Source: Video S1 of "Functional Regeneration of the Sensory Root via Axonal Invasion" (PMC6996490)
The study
The authors use a focused laser to cut single sensory axons of the dorsal root ganglion (DRG) in the peripheral nervous system of anaesthetised zebrafish larvae, as a model of root avulsion. They film the injured neurons and test how actin organisation in the axon relates to its behaviour near the spinal cord.

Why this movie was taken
It is the basic description of an injury with no drug treatment. Larvae are Tg(sox10:gal4); Tg(uas:lifeact-gfp), injured at 3 days post-fertilization. Lifeact-GFP labels actin in sox10-expressing cells, including DRG cells; it is shown in greyscale, brighter meaning more signal. Single panel, spinning disk confocal, probably a z-projection, one image every 5 min. The printed clock runs from 5 to 815 min. A red circle is drawn on the first frame; no legend explains it. No scale bar is visible in the first or last frame.

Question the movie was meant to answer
What do the cut DRG axon and its actin do over the hours after injury?

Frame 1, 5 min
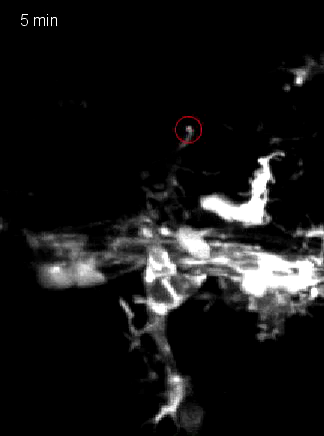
The dorsal root ganglion (DRG) holds sensory neurons and their glia just beside the spinal cord. Each neuron sends one branch outward to the periphery and a central branch into the cord through the dorsal root entry zone, where it normally runs along the cord in both directions. To enter during development, the pioneer growth cone builds actin-rich invasive protrusions, known from other zebrafish work (PMC6362287). Cutting the axon asks whether an injured neuron can rebuild that machinery and re-enter, or whether it retreats, stalls or grows elsewhere.

Here the ganglion is probably the cluster of rounded cells whose cortical actin outlines dark interiors, with a labelled process, likely the peripheral nerve and its glia, leaving ventrally. The longitudinal bundles at the ganglion's own level are unlikely to be the sensory tract, since DRG axons run in the dorsal tract of the cord (PMC9207214); they more likely belong to other sox10-lineage cells, such as ventral cord glia. The very bright bent cell nearby could be a pigment cell, an oligodendrocyte-lineage cell or another crest derivative.

A thin, faint process reaches far dorsally from the ganglion region, probably to about the height of the entry zone, and ends in a small actin-rich tip, which the circle marks. This could be the cut end or a new growth cone; one frame cannot distinguish them. The ganglion cells keep intact outlines, so there is no obvious sign of cell-body collapse soon after injury.

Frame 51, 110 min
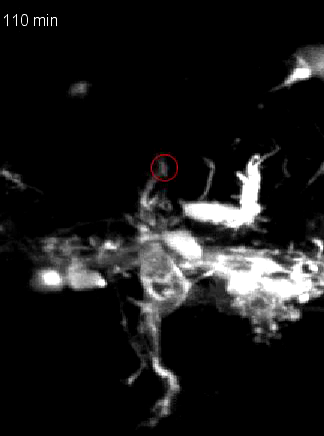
The injured process is drawing back toward the ganglion rather than advancing. The circled tip retracts from about 25 min, is lower by 55-65 min, and is followed lower still until about 85 min. Tissue drift over this time is less than a tenth of that distance, so it cannot explain the shortening. The circle follows this tip, which supports reading it as the tracked injured axon.

The last part is less certain. The shaft just behind the tip becomes thick and Lifeact-rich around 40-70 min, then almost vanishes by 85 min while a dim spot stays ahead of it, so some of the apparent retreat may be actin leaving the shaft. From about 90 min the tracked ending sits on a neighbouring strand and lies farther dorsal by 105 min; this could be slight regrowth or simply a second branch being followed. Actomyosin contraction could thicken the shortening shaft, but the movie shows no myosin. A rebuilt growth cone is not evident yet.

Nearby cells stay active: the bent cell's fine protrusions are remodelled from ganglion-directed to dorsal. The ganglion keeps cortical actin outlines, so this looks like local axon retraction rather than cell death.

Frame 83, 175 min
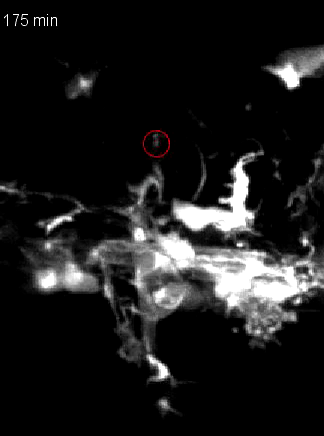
The injured axon extends back toward the cord and nearly regains its starting position. Its circled tip stays put until about 130 min, advances dorsally between about 140 and 165 min, fastest around 145-155 min, then slips back slightly by 175 min. At 165 min it is almost level with where it stood at 5 min, so it may again be close to the entry zone, although the cord boundary is unlabelled. Neither the ganglion nor the bent cell moves dorsally, so drift cannot explain the advance. Lifeact condenses into a small spot at the tip from about 155 min, peaks at 165 min and is dim by 175 min. This fits transient actin assembly in a growth cone; in development such concentrates form while the pioneer stalls and enters (PMC6362287), but one brief spot does not show invasion.

Behind the tip, the shaft resolves into two strands that form a loop, perhaps two branches or neighbouring axons. A dim gap separates loop from tip, so the link may be actin-poor or the tip may be a detached fragment.

Ventrally, the peripheral process loses its continuous distal end, leaving an isolated spot, while a neighbouring process develops a ruffled end. Actin inside the ganglion also rearranges, so remodelling reaches beyond the cut axon, although its cause is unclear.

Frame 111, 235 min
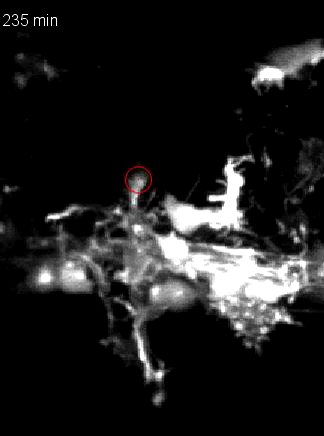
The injured axon loses the ground it gained: after its tip focus brightens again at 180-185 min, it draws back toward the ganglion until about 220 min, then nearly holds to 235 min. The ganglion and bent cell barely move along this axis, so drift does not explain it.

How much of this is true retraction is less clear. The distal tip does move steadily toward the loop, but it also dims almost to background by 205 min, and at 210 min the tracked position becomes the bright apex of the loop, which itself retreats little. This fits a thin, actin-poor connection reeling in, but a detached fragment could have faded and tracking passed to the apex. From about 205 to 215 min the loop resolves into one stalk, perhaps as one strand retracts or the two merge, and actin gathers in a rounded end by 210-220 min. This bulb, without obvious filopodia, looks more like a stalled or retracting ending than an invading growth cone.

Longitudinal and peripheral processes also thin or shorten while ganglion actin becomes more web-like; whether the injury causes this is unclear.

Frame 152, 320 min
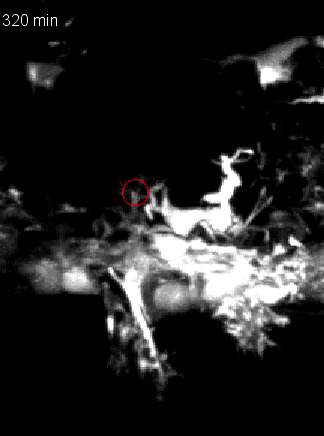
The injured axon fails to hold its stalled position and draws closer to the ganglion. Its bulb stays roughly in place until about 260 min, retreats in steps until about 305 min, then recovers only slightly by 320 min. The bent cell shifts much less, so drift explains only part of this. Actin first condenses in the shortened stump, brightest around 275-290 min, then fades to a faint nub. Filaments may be contracting and then disassembling, but the stump could also be thinning or leaving the imaged depth. No persistent invasive structure has formed.

Actin rises instead on the peripheral side: several ventral strands give way to one thick, straight, bright process by about 275-290 min, which reaches into the ganglion by 320 min with a forked proximal end. Bundling of axons or remodelling of sox10-lineage glia could do this; the marker cannot separate them, nor show that actin moved there from the stump.

The bent cell extends hooked protrusions beside the stump, so nearby signal must not be mistaken for regrowth.

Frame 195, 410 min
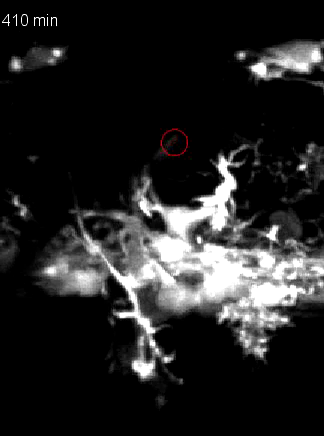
An actin-rich ending reappears well ahead of the stump and persists for over an hour, so the injured axon may be probing toward the cord again. A faint Lifeact patch becomes visible dorsal to the stump by about 335 min, brightens into a compact focus at 360-365 min, dims to a faint trace around 385-390 min and is visible again to 410 min, staying at nearly the same distance from the ganglion. It falls a little short of the 5 min position. The tracked tip jumps to this patch by 360 min, back to the stump at 385 min and out again by 400 min; because the patch never leaves, these jumps are switches of tracking, not rapid growth and retraction.

The axon may have regrown as a thin, actin-poor shaft, the ending may have entered the imaged depth, or the patch may be a detached fragment or another cell's process. At 410 min a dim streak partly bridges patch and stump, favouring a connected axon without proving it. The focus at 360-365 min is brief, so no stable invasive structure forms.

The peripheral process, after slight change to 380 min, rapidly extends dorsally across the ganglion, ending in a thin filament, while short side branches form. This makes bundling of axons less likely; a motile glial or other crest-derived cell is plausible. The ganglion cells remain outlined, arguing against overt collapse.

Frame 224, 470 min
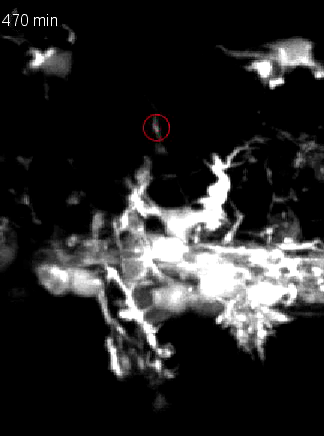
The injured axon holds well ahead of its stump, then advances to about the level it occupied at the start. Its actin-rich ending slips back slightly by 420 min and stays near that distance until about 455 min, with a faint fine extension dorsally at 435-445 min, probably a filopodium. Between about 455 and 465 min it moves quickly dorsally, passing its 410 min position and reaching or slightly exceeding the 5 min level. The bent cell and ganglion hardly shift, so drift cannot explain this. Lifeact condenses into a narrow, bright streak at 465 min that is dimmer by 470 min, with a hair-thin extension ahead, consistent with a small growth cone close to the entry zone. At 460 min the stump nearly joins the tip, and by 470 min a spot lies between them, so a continuous but actin-poor axon looks more likely than a detached fragment. Whether this streak is an invasive structure remains open, since the cord boundary is unlabelled.

The peripheral process reverses: its shaft thickens, and its dorsal end withdraws rapidly across the ganglion between 435 and 445 min, while strands extend alongside it ventrally. Such rapid reversal suggests exploratory motility, probably of a glial or other crest-derived cell. Rounded ganglion outlines sharpen, through cortical actin or thin surrounding glial processes.

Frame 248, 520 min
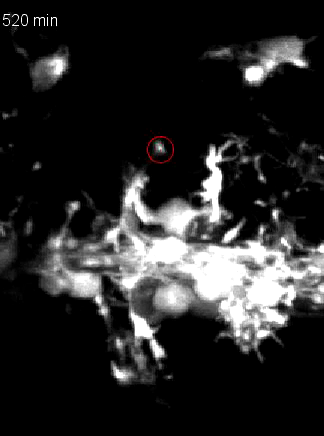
The injured axon has again failed to hold its advance. Its tip streak barely moves by 475 min, then shortens toward the ganglion by 485 min, collapsing onto the spot that lay behind it; streak and spot are joined as this happens. The bent cell shifts slightly dorsally instead, so drift cannot explain this. By 485-490 min the ending is a compact Lifeact focus, which stalls to 520 min a little below the level reached at 465-470 min. A stalled growth cone or retraction bulb would look like this. So might an entry attempt: in development, pioneer growth cones at the entry zone stall, withdraw filopodia and concentrate actin centrally (PMC6362287). No forward movement follows within this interval, so invasion is not shown.

The presumed stump lies pressed against an arm from the bent cell, with only a thin dark line between two parallel arms around 500-505 min, and it stays separated from the focus. Its identity, and any link to the focus, is therefore uncertain.

The peripheral process surges along the ganglion edge around 495-500 min, sending a short finger across it, then loses both the finger and its continuous shaft by 520 min. This repeated probing supports a motile glial or other crest-derived cell. Rounded ganglion profiles persist, so the cells have not visibly collapsed.

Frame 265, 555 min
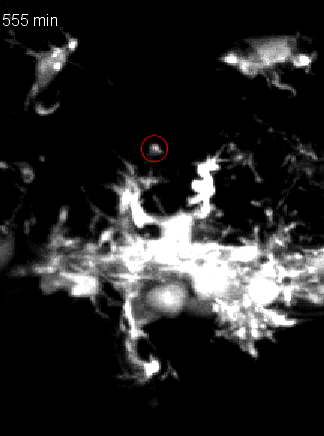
The injured axon remains stalled short of the cord. Its compact Lifeact focus barely moves along the dorsal axis and shifts slightly sideways, in the same direction as the bent cell, so drift may account for that. The focus dims around 535-540 min and recovers by 555 min, which fits actin turning over in a persistent ending without productive protrusion, although a change in depth could also dim it.

The presumed stump sprouts several short spikes by 555 min, some toward the focus, with faint signal between them from about 540 min. They could be axonal regrowth, but this arm's continuity with the bright neighbouring cell makes protrusions of that cell at least as likely. The cell at its base brightens and turns angular by 530 min, consistent with cortical actin remodelling.

Ventrally, a bright actin-rich segment travels outward while a continuous strand re-forms along the ganglion, ending in a knob with fine filaments. A spike across the ganglion lasts only briefly. The dorsal cells also extend hooked protrusions, so the stall is not a general loss of motility.

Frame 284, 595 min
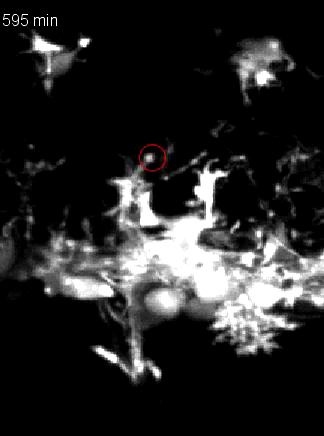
The injured axon gives up a little more ground, then stalls again. Its Lifeact focus slips toward the ganglion between about 560 and 580 min and then holds. The ganglion shifts slightly the same way, so drift explains part of this but probably not all. The focus is brighter around 570-590 min and stretches toward the stump, with faint signal joining them through 595 min. This suggests actin turnover in a connected ending rather than an invading growth cone, though overlap in projection could mimic a link.

From about 575 min the presumed stump separates more clearly into two parallel arms: one belongs to the bright bent cell, while the other runs beside it toward the ganglion and could be axonal. A spur on the stump lengthens from about 565 min into a thin, actin-rich filament that reaches the tip of the bent cell's stalked process by 575 min and remains there to 595 min. It is probably exploratory contact between neighbouring protrusions, although which cell makes it is unclear.

Ventrally, the peripheral process loses its actin-rich knob, narrows to a point by 575 min, then grows bright diverging branches by 595 min, consistent with renewed exploratory protrusion.

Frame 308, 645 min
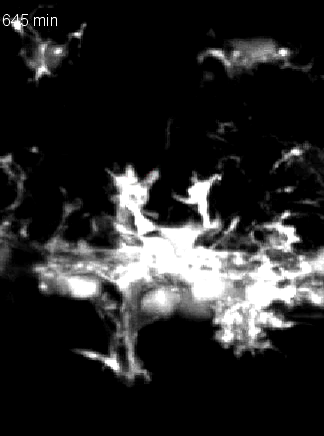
The injured axon's ending is pulled back until it can no longer be told from the stump, so this attempt to reach the cord has failed too. The compact Lifeact focus stretches into a short streak joined to the stump by about 605-610 min, draws toward the ganglion, fastest around 620-635 min, and merges with it. The rounded ganglion cell barely moves along this axis, so drift cannot explain the retreat. The continuous streak supports a thin connection reeling in, though overlap in projection remains possible. By 645 min the circle is gone and the stump's two arms have condensed into one bright mass with short spikes. These could be axonal filopodia or protrusions of the bent cell.

A separate process, faint beside the tip at 595 min, lengthens dorsally from the side of the stump and by about 610-640 min reaches at least the level where the axon stood at the start. Its lower part fades by 645 min, leaving a dim distal segment. It is untracked and may belong to another sox10-lineage cell, but a second branch of the injured axon cannot be excluded.

Ventrally, the outward branch lengthens until about 635 min, and the shaft resolves into parallel strands, consistent with continued exploratory motility. The ganglion's rounded cell persists, with no overt collapse.

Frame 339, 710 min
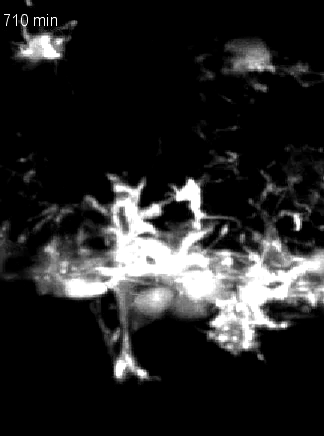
The injured axon makes no identifiable new attempt to reach the cord; actin remodelling here is mostly sideways. The mass that absorbed its tip changes little until about 675 min, then opens into arms around a dark gap by 695-710 min, with spikes but no sustained dorsal growth. A side arm from it extends rapidly to the neighbouring bright, stalked process by 685 min, bends along it by 695 min, then shortens to a blunt, Lifeact-rich stub with a thin strand by 710 min. This looks like exploratory contact, more probably by a crest-derived cell than the axon, though projection cannot prove touching.

The distal remnant of the separate dorsal process stays near the axon's original level, hardly changing, until about 680 min, then slips toward the ganglion and fades by about 700 min. Whether it was a branch of the injured axon or another cell's process is unknown, but it too fails to keep its position.

Ventrally, the peripheral process keeps its outward branch until about 685 min, then loses it by 695 min as actin concentrates in short feet. The rounded ganglion cells persist, so failed regrowth is not accompanied by overt collapse.

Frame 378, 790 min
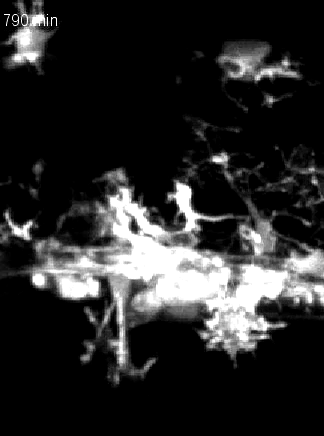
The injured axon still makes no identifiable attempt to re-enter the cord, and the system reorganises beside the ganglion. The side arm that reached toward the stalked process withdraws by about 735 min, so that contact, if real, was brief. The arms of the mass that absorbed the axon tip then close their dark gap by about 750 min and break into short ruffles and spikes. Their dorsal edge hardly moves, consistent with actin turnover without net outgrowth.

From about 735 min a very bright Lifeact-rich structure, a cell or cell sheet, spreads ventrally over the dorsal side of the rounded ganglion cells, roughly doubling the area it covers by 790 min. This is probably a glial or other crest-derived cell rather than neuronal collapse, since the rounded profiles remain visible beneath it. Glia that ensheathe DRG neurons remodel after axon damage in zebrafish (PMC6098834), but nothing here identifies the cell.

Nearby, a sox10-lineage cell builds a long, branched dorsal process, perhaps as an oligodendrocyte-lineage cell, so the surroundings still permit growth of some cells. The stalked process keeps a straight side branch extended toward that cell for the whole interval, a far more stable reach than those near the ganglion. The peripheral process loses its feet by 750 min, then sends out new branches by 775-790 min.

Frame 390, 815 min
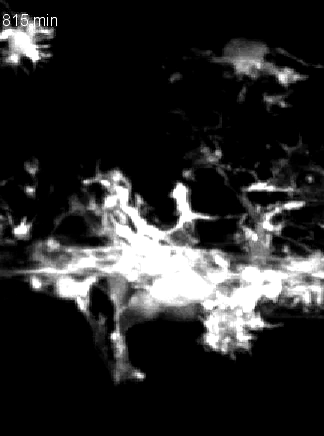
The injured axon ends the movie without an identifiable re-entry into the cord. The mass that absorbed its tip opens into small actin-rimmed loops by 810-815 min and extends a short lateral finger, but its dorsal edge gains almost nothing. Over the whole recording, the tracked axon retracted, came back to about its starting level twice, at 165 and 465-475 min, and lost that ground each time. Its brightest moments at that level were brief, while its long-lived Lifeact focus sat slightly short of it. This fits failure to stabilise an invasive growth cone, though after 645 min the axon cannot be separated from its neighbours.

The growth of the possible oligodendrocyte-lineage cell was not stable either: its dorsal branches fade after about 800 min, while thick actin-rich processes form near its cell body by 805-815 min. These may be exploratory; nothing here shows myelination.

Ventrally, the peripheral process withdraws its hooked branch by 800 min, and a thin web then joins its shaft to a neighbouring strand, suggesting sheet-like glial or crest-cell protrusion. The actin-rich covering over the ganglion persists, with rounded cells still visible beneath.

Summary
Dorsal root ganglion neurons link the periphery to the spinal cord. In zebrafish development, a pioneer axon enters the cord using actin-rich invasive protrusions (PMC6362287), so re-entry after a cut should require rebuilding such a structure and stabilising it. Here the tracked ending retracted toward the ganglion over about the first 85 min, then regained almost its starting level by 165 min. It drew back into a rounded, Lifeact-rich bulb by 210-235 min and was closest to the ganglion around 305 min. From about 335 min a faint ending stood well ahead of the stump and held its place to about 455 min, then advanced quickly to the starting level or slightly beyond at 465-475 min. It fell back by 485-490 min, stalled as a compact focus and was pulled into the stump region by 645 min, after which the axon could not be identified. An untracked process beside it also reached the starting level at about 610-640 min and was lost by 700 min. Neighbouring sox10-lineage cells kept extending and withdrawing protrusions throughout, and an actin-rich covering spread over the ganglion from about 735 min. Rounded ganglion profiles remained visible, so overt cell-body collapse was not seen.

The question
This movie answers the question partly. The cut axon retracts, returns to about its original level twice and loses that ground each time, with no identifiable re-entry into the cord. The study's own text describes the same sequence of retraction, re-extension to the entry zone and a second retraction, and reports that axon-less cell bodies survive for days. Actin gathers in foci or bulbs that mostly fade, move or collapse within minutes to tens of minutes (155-165, 210-250, 275-290, 360-365 and 465 min). The longest-lived focus, from about 485 min to its merger with the stump, accompanied stalling. In development actin also concentrates while the pioneer stalls, but entry follows; here it did not, so actin accumulation alone did not mark success. The 5, 85, 165, 305, 465, 520 and 645 min images show the sequence best. Uncertainty remains because the link between tip and stump was often invisible, tracking sometimes jumped between stump and distal patch, the cord boundary is unlabelled, neighbouring cells share the marker, and the axon is lost after 645 min. One axon without an uninjured control cannot show how typical this is.

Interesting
1. A sox10-lineage covering spreads over the dorsal side of the ganglion from about 735 min. It could be ensheathing glia, which respond to distal axon damage in zebrafish (PMC6098834), other crest-derived cells, or normal development. I am fairly confident of the spreading, but not of cell identity or cause. Separate neuronal and glial reporters, with uncut ganglia as controls, would test this.

2. The peripheral process repeatedly crosses the ganglion and withdraws, as at 380-445 and 495-520 min. This suggests a motile cell surveying the injured root, though ordinary glial motility is equally possible. I am moderately confident that it is not an axon. Single-cell labelling would identify it, and ablating it would test whether it affects regrowth.

3. The ending regains all its lost distance by 465 min, then falls back and stalls as a compact focus for about two hours before being pulled back. It may meet a barrier at the entry zone, or it may lack adhesion or traction. I am fairly confident of the positions but have low confidence in the cause, since the ending's continuity with the neuron was not always visible. A membrane marker in the injured neuron would show continuity, and a labelled cord boundary would show where it stalls.

